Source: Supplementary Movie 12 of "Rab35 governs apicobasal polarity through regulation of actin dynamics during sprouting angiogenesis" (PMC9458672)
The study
The authors examine what Rab35 does in sprouting angiogenesis, using human umbilical vein endothelial cells (HUVECs) and zebrafish. Part of the work asks how Rab35 relates to the actin cytoskeleton.

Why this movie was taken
It is a live two-drug experiment on flat-cultured HUVECs expressing GFP-Rab35, mCherry-Arp2 (part of the Arp2/3 complex, which mediates actin branching) and mito-LAMA, a GFP-binding nanobody targeted to mitochondria. Mito-LAMA is designed to hold GFP-tagged protein at mitochondria until the drug trimethoprim (TMP) is added. CK-666, an Arp2/3 inhibitor, is added after TMP. On-screen labels such as +TMP and +CK-666 mark the treatments. Green is taken to be GFP-Rab35 and red mCherry-Arp2; the caption does not state the colours. Single panel, 108 frames; the printed clock runs from 0 to 535 s, about 5 s per frame. No scale is given.

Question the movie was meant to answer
Where in the cell are Rab35 and Arp2, and does the distribution of either one change after each drug is added?

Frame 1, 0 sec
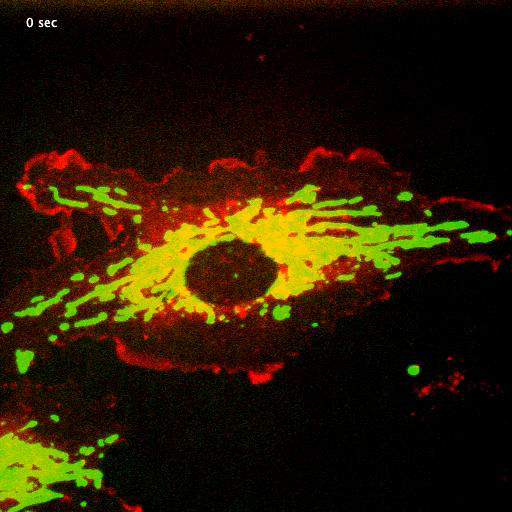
Endothelial cells push their edges outward with branched actin: the Arp2/3 complex, which contains Arp2, nucleates new filaments on the sides of existing ones, and the growing network drives lamellipodia and ruffles. Rab35 is a small GTPase that, in other cells, cycles between cytosol and membranes, acting at the plasma membrane and endosomes in recycling and actin regulation. Here mito-LAMA should hold GFP-Rab35 on mitochondria until TMP loosens the nanobody's grip. The experiment can then ask where freed Rab35 goes, and whether blocking Arp2/3 with CK-666 alters that.

No drug label has appeared, and the trap is holding: GFP-Rab35 marks rods and tubules with mitochondrial shape, crowded around the nucleus and strung out along the cell's long axis, with no obvious Rab35 at the cell border. mCherry-Arp2 instead lines the curved, ruffle-like margins in discontinuous bands, consistent with local branched-actin assembly, so the edge can concentrate Arp2 while most visible Rab35 is sequestered. Untagged Rab35, if present, would escape the trap. The two signals overlap around the nucleus, but outlying mitochondria show only a weak Arp2-channel signal, no more than strong GFP spilling over would give. The overlap therefore probably reflects the thick, Arp2-rich cell centre and that spillover, more than Arp2 recruitment by trapped Rab35.

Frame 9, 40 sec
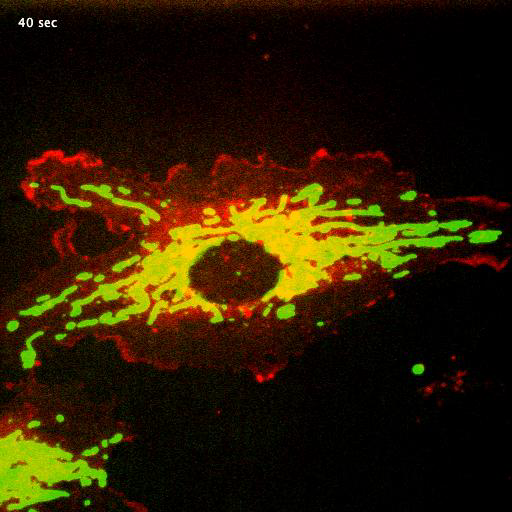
The cell is still in its undrugged baseline, and its branched-actin edge is already remodelling while the Rab35 trap holds. Along the lower margin, the broad mCherry-Arp2 band gradually thins to a faint, scalloped rim. The upper ruffles change shape but keep bright Arp2, and the Arp2-rich patch in the gap behind the side lobe opens into two thin strands. Local networks are probably disassembling as ruffles fold back or subside, while others persist, although a ruffle tilting out of focus could also dim the band. Any later CK-666 effect must exceed this spontaneous turnover.

GFP-Rab35 stays on mitochondria with no visible gain at the border, so Arp2 redistributes without visible Rab35 arriving or leaving there. The mitochondria themselves are active: one in the side lobe extends toward the cell body and meets a neighbour (contact or fusion), and a rounded one draws out a hooked tubule, probably pulled by microtubule motors. Those shape changes carry the trapped Rab35 along and are not its release.

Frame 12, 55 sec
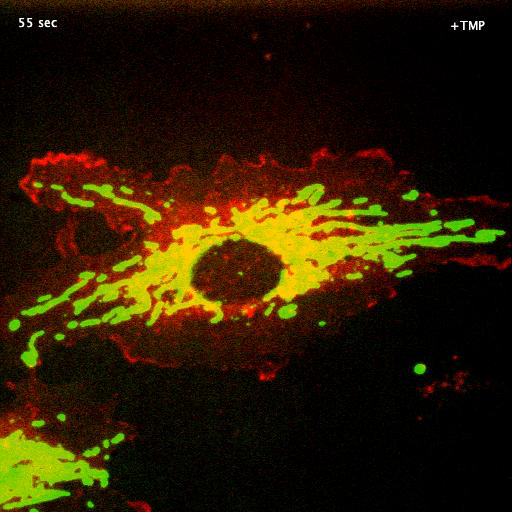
TMP has just been added, but GFP-Rab35 has not visibly left its trap: it still outlines sharply defined mitochondria, with no new signal at the ruffles and no clear rise in the cytosol. TMP must cross the plasma membrane and bind the DHFR part of the LAMA nanobody, shifting it to a form that holds GFP weakly. This frame therefore probably catches the drug before enough Rab35 has let go to show.

The mitochondria keep remodelling. In the side lobe, a bent tubule now shows a gap near its outer end, suggesting fission or a stretch out of focus, while a rod on the opposite side of the cell body meets the short mitochondrion beside it. Neither needs TMP to explain it.

Arp2 still lines the side lobe, whose band becomes more finely scalloped, and the lower rim keeps thinning. That thinning began before TMP, so it cannot be credited to freed Rab35.

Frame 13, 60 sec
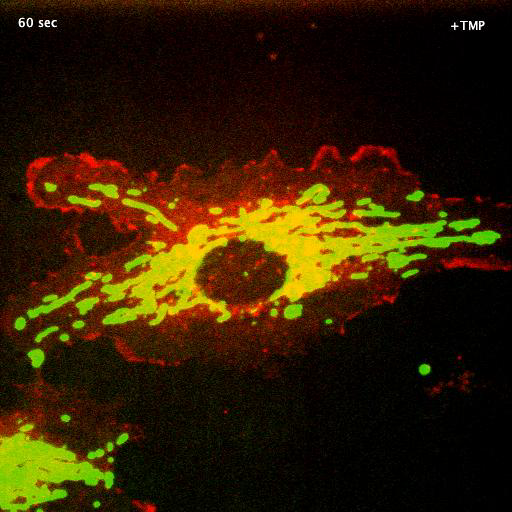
The branched-actin edge reorganises strongly, yet Rab35 is still held on mitochondria. In the side lobe, the scalloped mCherry-Arp2 band becomes a smoother rim wrapping the rounded tip, two ruffles on the upper margin bow out into taller arches, and a rim appears along the lower right margin as the small ruffle on the underside vanishes. Arp2/3 networks are probably assembling at some sites and disassembling at others. The lower left rim has thickened slightly, so its earlier thinning was not a one-way loss.

GFP-Rab35 shows no gain at these ruffles, giving no sign that freed Rab35 drives them, although saturated mitochondrial signal could hide a small release. Mitochondria have separated, probably by fission: the hooked tubule is detached from its rounded body, and the long side-lobe tubule is in two pieces. This is a lot for five seconds, and the whole field jumps, so drug addition may have disturbed the cells or hidden a pause.

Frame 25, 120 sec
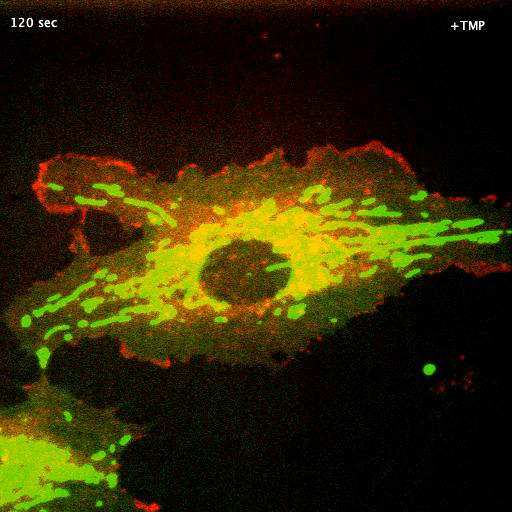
TMP is now releasing Rab35 from the trap. A diffuse GFP-Rab35 signal becomes noticeable in the cell body by about 80 s and builds until it fills the lamella out to its margins, in the neighbouring cell too. It falls off along the side lobe, from the broad base where the lobe joins the cell body to the tip, which lags, as expected for a pool spreading outward from a cell centre that holds most of the mitochondria; a thinner tip would also look dimmer. The gradual rise fits TMP entering and unbinding nanobodies one by one, with freed Rab35 spreading by diffusion. The nuclear area brightens too, to about the level of the thin lamella, so it is dark only beside the perinuclear cytoplasm; that signal could lie inside the nucleus or in cytosol above and below it. Mitochondria remain bright, so release is incomplete.

Freed Rab35 looks mostly cytosolic; it is not clearly concentrated at ruffles, though membrane-bound Rab35 spread over a thin lamella could look similar.

mCherry-Arp2 stays at the edge. The two upper arches merge into one broad front, and the lobe's rim thins while its tip draws in slightly. Given the baseline turnover, this need not be Rab35's doing. The lobe's split tubule touches and parts again, so my earlier fission call is uncertain.

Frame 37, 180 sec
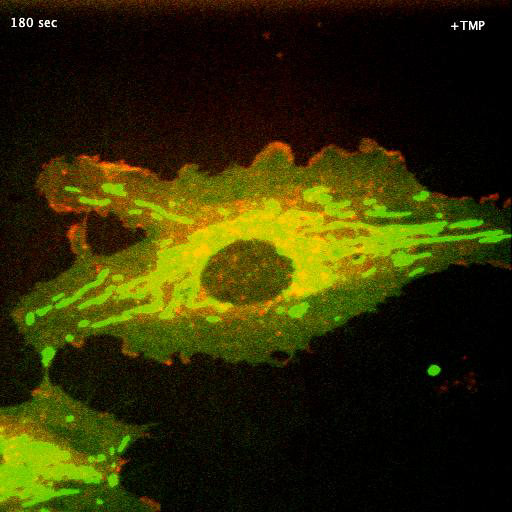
Rab35 keeps leaving the mitochondrial trap, and the freed pool now reaches the ruffles. Diffuse GFP-Rab35 rises steadily through the lamella. The tip of the side lobe still lags behind the lamella, as expected if it lies farthest from the mitochondria that release Rab35. Mitochondria stay bright, so much Rab35 is still bound or their signal is saturated.

The side lobe's upper ruffle and the new rounded ruffle on the upper margin, nearly pure mCherry-Arp2 earlier, now carry both signals, but in different ways. In the rounded ruffle, Rab35 only matches the lamella beneath it. In the lobe's ruffle, from about 160 s, it forms a band roughly 1.4 times brighter than the lobe beside it, following the Arp2-rich fold. Rab35 may be binding ruffle membrane there, but a thick or folded ruffle also holds more cytosol, so this overlap alone does not prove recruitment.

Branched actin is being redistributed, not simply gained. The broad upper front breaks into separate ruffles, one swelling into a dome by about 160 s, and the lobe's upper rim thickens and appears to fold inward. Arp2 meanwhile weakens at the lobe tip and lower right edge. Freed Rab35 could contribute, but baseline turnover was similar, and there is no untreated cell for comparison.

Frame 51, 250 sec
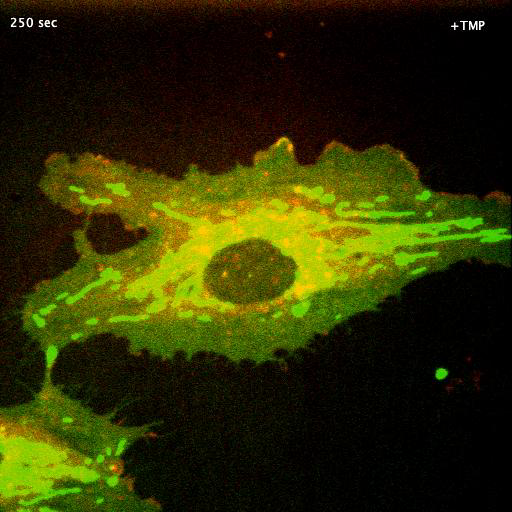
The cell is winding down most of its branched-actin edge while freed Rab35 continues to accumulate in the cytoplasm. mCherry-Arp2 persists around the side lobe and its connecting strand until about 190 s, then fades over roughly 30 s, and the lower margin is left with small scallops and few Arp2 patches. The Rab35-rich fold on the lobe's upper rim disperses in the same period, so that enrichment lasted less than a minute. CK-666 has not been labelled as added, so this Arp2 loss cannot be credited to it. It could be ruffle turnover, a response to TMP or released Rab35, or a focus shift. Bleaching probably contributes, but the edge loses more Arp2 than the lamella behind it, and the neighbour builds a small Arp2 patch at its border. The left end draws in slightly, and fine fibres appear there and on the neighbour, probably retraction fibres or filopodia.

The upper dome is the exception: it narrows into a peak whose tip grows bright in both Arp2 and Rab35. Rab35 there rises from the lamella's level to about 1.3 to 1.4 times it, although a folded membrane would also concentrate both signals. Mitochondria remain bright, so some Rab35 is probably still trapped.

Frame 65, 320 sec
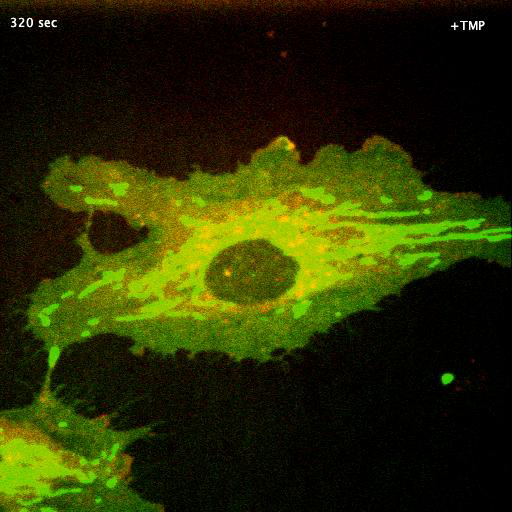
Freed Rab35 appears to be nearing a steady distribution while the cell keeps a few branched-actin sites active. The diffuse GFP-Rab35 signal in the lamella rises by less than a tenth, so release has probably slowed, though mitochondria remain bright and some Rab35 is probably still held there.

The upper peak keeps both Rab35 and Arp2 at its tip for the whole 70 s, Rab35 reaching about 1.6 times the lamella's level, even as the tip becomes jagged, flattens to one side by about 285 s and rounds up into a small cap. That persistence makes a chance overlap less likely, but a folded tip could stay thick throughout. On the ruffles beside it, Arp2 rims shift and a new rounded lobe forms while Rab35 stays at or below the lamella's level, so Rab35 does not visibly concentrate wherever Arp2 does.

The side lobe loses nearly all its Arp2 patches, and the strand below it thins to a thread, probably through retraction. The neighbour's Arp2 patches strengthen even though its margin creeps back between fine fibres, which argues against bleaching as the sole cause of the losses. CK-666 is still absent, so this is its baseline.

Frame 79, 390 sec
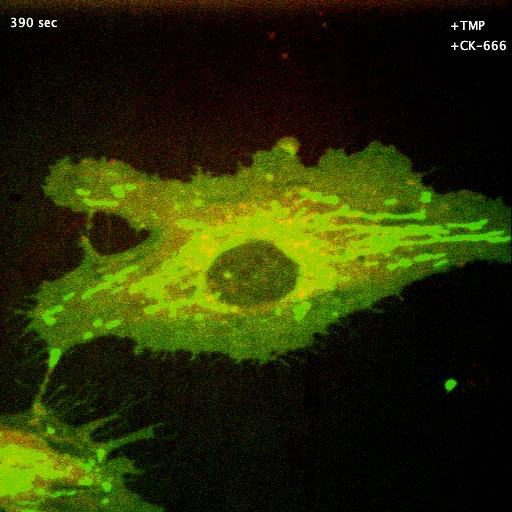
CK-666 now appears to be stopping branched-actin renewal: nearly all the remaining mCherry-Arp2 leaves the cell edge within about 30 s of the label appearing at 355 s. In other work, CK-666 traps Arp2/3 in an inactive conformation (PMC9189929), so old branches turn over without replacement. The neighbour loses most of its edge Arp2 between 355 and 360 s, and by 380 s the patches are gone as its margin draws back between tapering, spiky processes. The whole image changes abruptly in that step, so a pause for drug addition may hide some elapsed time. The processes are probably retraction fibres or bundled-actin protrusions left as lamellipodia collapse. The main cell's upper right ruffle loses its Arp2 rim and the lower margin becomes more finely spiked; only the upper cap and a faint spot on the side lobe's rim keep Arp2. Earlier Arp2 losses came without the drug, but near-simultaneous loss in both cells makes CK-666 the likelier cause, though perinuclear puncta dim too, so focus may contribute.

Rab35 stays spread through the lamella and bright on mitochondria. The upper cap keeps its Rab35, about 1.5 times the lamella's level, while its sharp Arp2-rich tip fades into a rounded bulge, so Rab35 there may not need continued branching, or the bulge is simply thick.

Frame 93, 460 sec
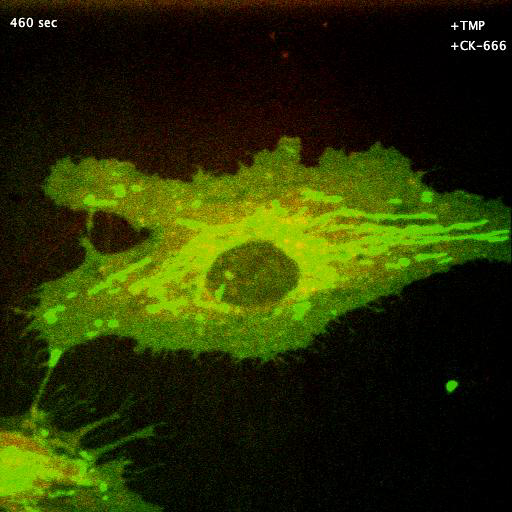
With CK-666 still present, the two cells respond differently. The main cell has largely stopped remodelling its edge, as expected if Arp2/3 can no longer nucleate the branches that push ruffles out: its outline keeps its small scallops and spikes and moves clearly less than in the minute before the drug, continuing a slowdown that began after TMP. The last faint mCherry-Arp2 on the side lobe's rim fades, and no new Arp2 band forms.

The neighbour keeps shrinking. Its visible body loses about 15% of its area in 70 s as the sheet between its tapering processes pulls back, while the processes stay anchored and thin. That makes them retraction fibres, probably held by adhesions, with contraction or membrane tension unopposed by new branched actin.

Freed GFP-Rab35 stays spread through the lamella, showing that its broad distribution does not need edge Arp2. The upper cap, however, flattens into a blunt tab. Its Arp2 reaches the lamella's level by about 430 to 450 s, with Rab35 following. This weakens my suggestion that Rab35 there might be independent of branching and favours a collapsing thick fold.

Mitochondria keep moving: one slides across the nuclear area from about 415 s, so the cell is not simply immobilised.

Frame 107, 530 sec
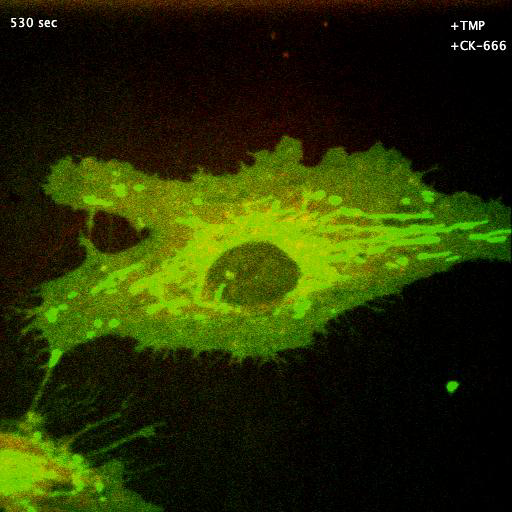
With CK-666 still present, the cells remain in a ruffle-free, spike-fringed state: no mCherry-Arp2 band returns at any margin, and no ruffle forms. The main cell's outline is nearly fixed, and the upper tab rounds into a small knob without regaining Arp2 or clear Rab35 enrichment. The neighbour still retreats at much the same pace, its body losing roughly another 14% of its visible area, and the broad base of its upper process narrows to a thread, so contraction or membrane tension probably continues where branching no longer opposes it.

Freed GFP-Rab35 stays spread to the edges and does not return to the trap in any obvious way. Its broad distribution therefore outlasts edge Arp2 by more than a minute at the last Arp2 sites and by over two minutes along most of the margin, although a small membrane-bound pool could be hidden within it.

Mitochondria keep changing shape: a rod above the nucleus becomes two rounded bodies, and a tubule toward the far right develops a gap. Fission or rounding is likely, but light stress or focus could contribute.

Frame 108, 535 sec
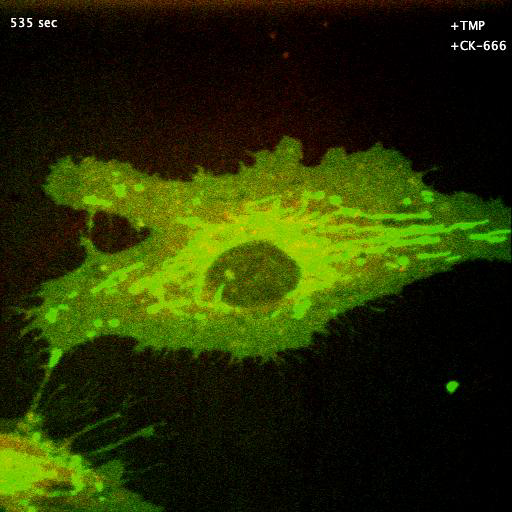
Neither Rab35 nor Arp2 visibly changes its distribution in this last 5 s. The margins stay spiky and nearly fixed, no mCherry-Arp2 band returns, and GFP-Rab35 still fills the lamella to its edges. Mitochondria keep shifting: above the nucleus, part of the crowded network resolves into a thin bent tubule, through movement or a small focus change.

Over the whole movie, TMP moved much of the visible Rab35 from mitochondria into a broad cytoplasmic pool, with only transient enrichment at a few ruffles. Arp2 marked ruffling edges before TMP, so its placement did not need freed Rab35. Its last edge signal went after CK-666, while Rab35 stayed spread, so Rab35's broad distribution appears independent of Arp2/3 activity. Still, Arp2 was already declining before CK-666, there is no vehicle control here, and a diffuse pool could hide membrane-bound Rab35.

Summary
Arp2/3 builds the branched actin that pushes ruffles outward, while mito-LAMA holds GFP-Rab35 on mitochondria until TMP weakens the nanobody's grip. From 0 to 60 s, Rab35 outlines mitochondria, and mCherry-Arp2 lines ruffles that form, shift and fade without visible Rab35. After TMP is labelled at 55 s, diffuse Rab35 appears by about 80 s and fills the lamella over the next minute or two, reaching the tip of the side lobe last. Mitochondria stay bright, so release is probably incomplete. Rab35 briefly enriches in a folding ruffle on the side lobe (about 160 to 190 s), then at an upper peak that holds both proteins from about 240 s until after CK-666 is added. Between about 190 and 250 s much of the edge Arp2 fades; by 355 s, when CK-666 is labelled, its excess over the lamella has already fallen by roughly 70 to 80%. By 390 s the remaining edge Arp2 is nearly gone and ruffling has stopped, as expected if branches are no longer renewed. The neighbour, which was shrinking slowly before, now retreats about three times faster, losing over a third of its visible area by 535 s and leaving retraction fibres. The main cell's outline grows nearly still, the upper peak loses Arp2 and then its Rab35 enrichment, and mitochondria keep moving.

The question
Partly. Before TMP, visible Rab35 is mitochondrial and Arp2 is at ruffles and around the nucleus (0, 60 s). After TMP, Rab35 clearly spreads through the cytoplasm to the margins (120 to 250 s), joining Arp2 most convincingly in the lobe's fold (180 s) and at the upper peak (250 to 355 s), where it is about 1.4 to 1.6 times brighter than nearby cytoplasm. After CK-666, the remaining edge Arp2 disappears (355 to 390 s, nearly complete by 460 s). Rab35 stays broadly spread, but its enrichment at the peak fades by about 480 s, after Arp2. That could mean local Rab35 needs branched actin, or that a thick fold collapsed. Most edge Arp2 went before CK-666, there is no vehicle control, and some GFP spills into the Arp2 channel, so drug effects on Arp2 are not isolated here. The authors' companion movies help: CK-666 without TMP clears edge Arp2 within about a minute while Rab35 stays throughout the cell (Movie 8), and edge Arp2 also fades over several minutes after TMP without CK-666 (Movie 10).

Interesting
1. Edge Arp2 declines before CK-666 (190 to 250 s). Freed Rab35 might restrain branching, but turnover, TMP, focus or bleaching could explain it. mCherry dims generally, including in material beside the cell, yet the edge loses more than the lamella. A similar decline follows TMP in Movie 10 and in a DENNd1c-knockdown cell (Movie 13), so it recurs, but all three have both TMP and freed Rab35. Low confidence in the cause. Test: TMP with trapped GFP alone and with GTP- or GDP-locked Rab35, alongside a far-red membrane marker.

2. Rab35 is enriched in a folding ruffle and at one peak while other Arp2-rich ruffles only match the lamella (160 to 355 s). Rab35 may mark a later stage, such as a folding ruffle or macropinocytic cup. Moderate confidence in the enrichment, low in recruitment. Test: the Rab35-to-membrane-dye ratio in three dimensions, with dextran uptake.

3. The main cell's lower margin becomes finely scalloped before CK-666 (250 s) and spikier afterwards, while the neighbour's sheet collapses around fixed fibres. Bundled actin or retraction fibres may be exposed as branched networks shrink; in fibroblasts, losing Arp3 abolishes ruffling and leaves many filopodia (PMC7882613). Confident of the shape, unsure of the cause. Test: image F-actin, fascin and paxillin, with formin inhibition and CK-666 washout.

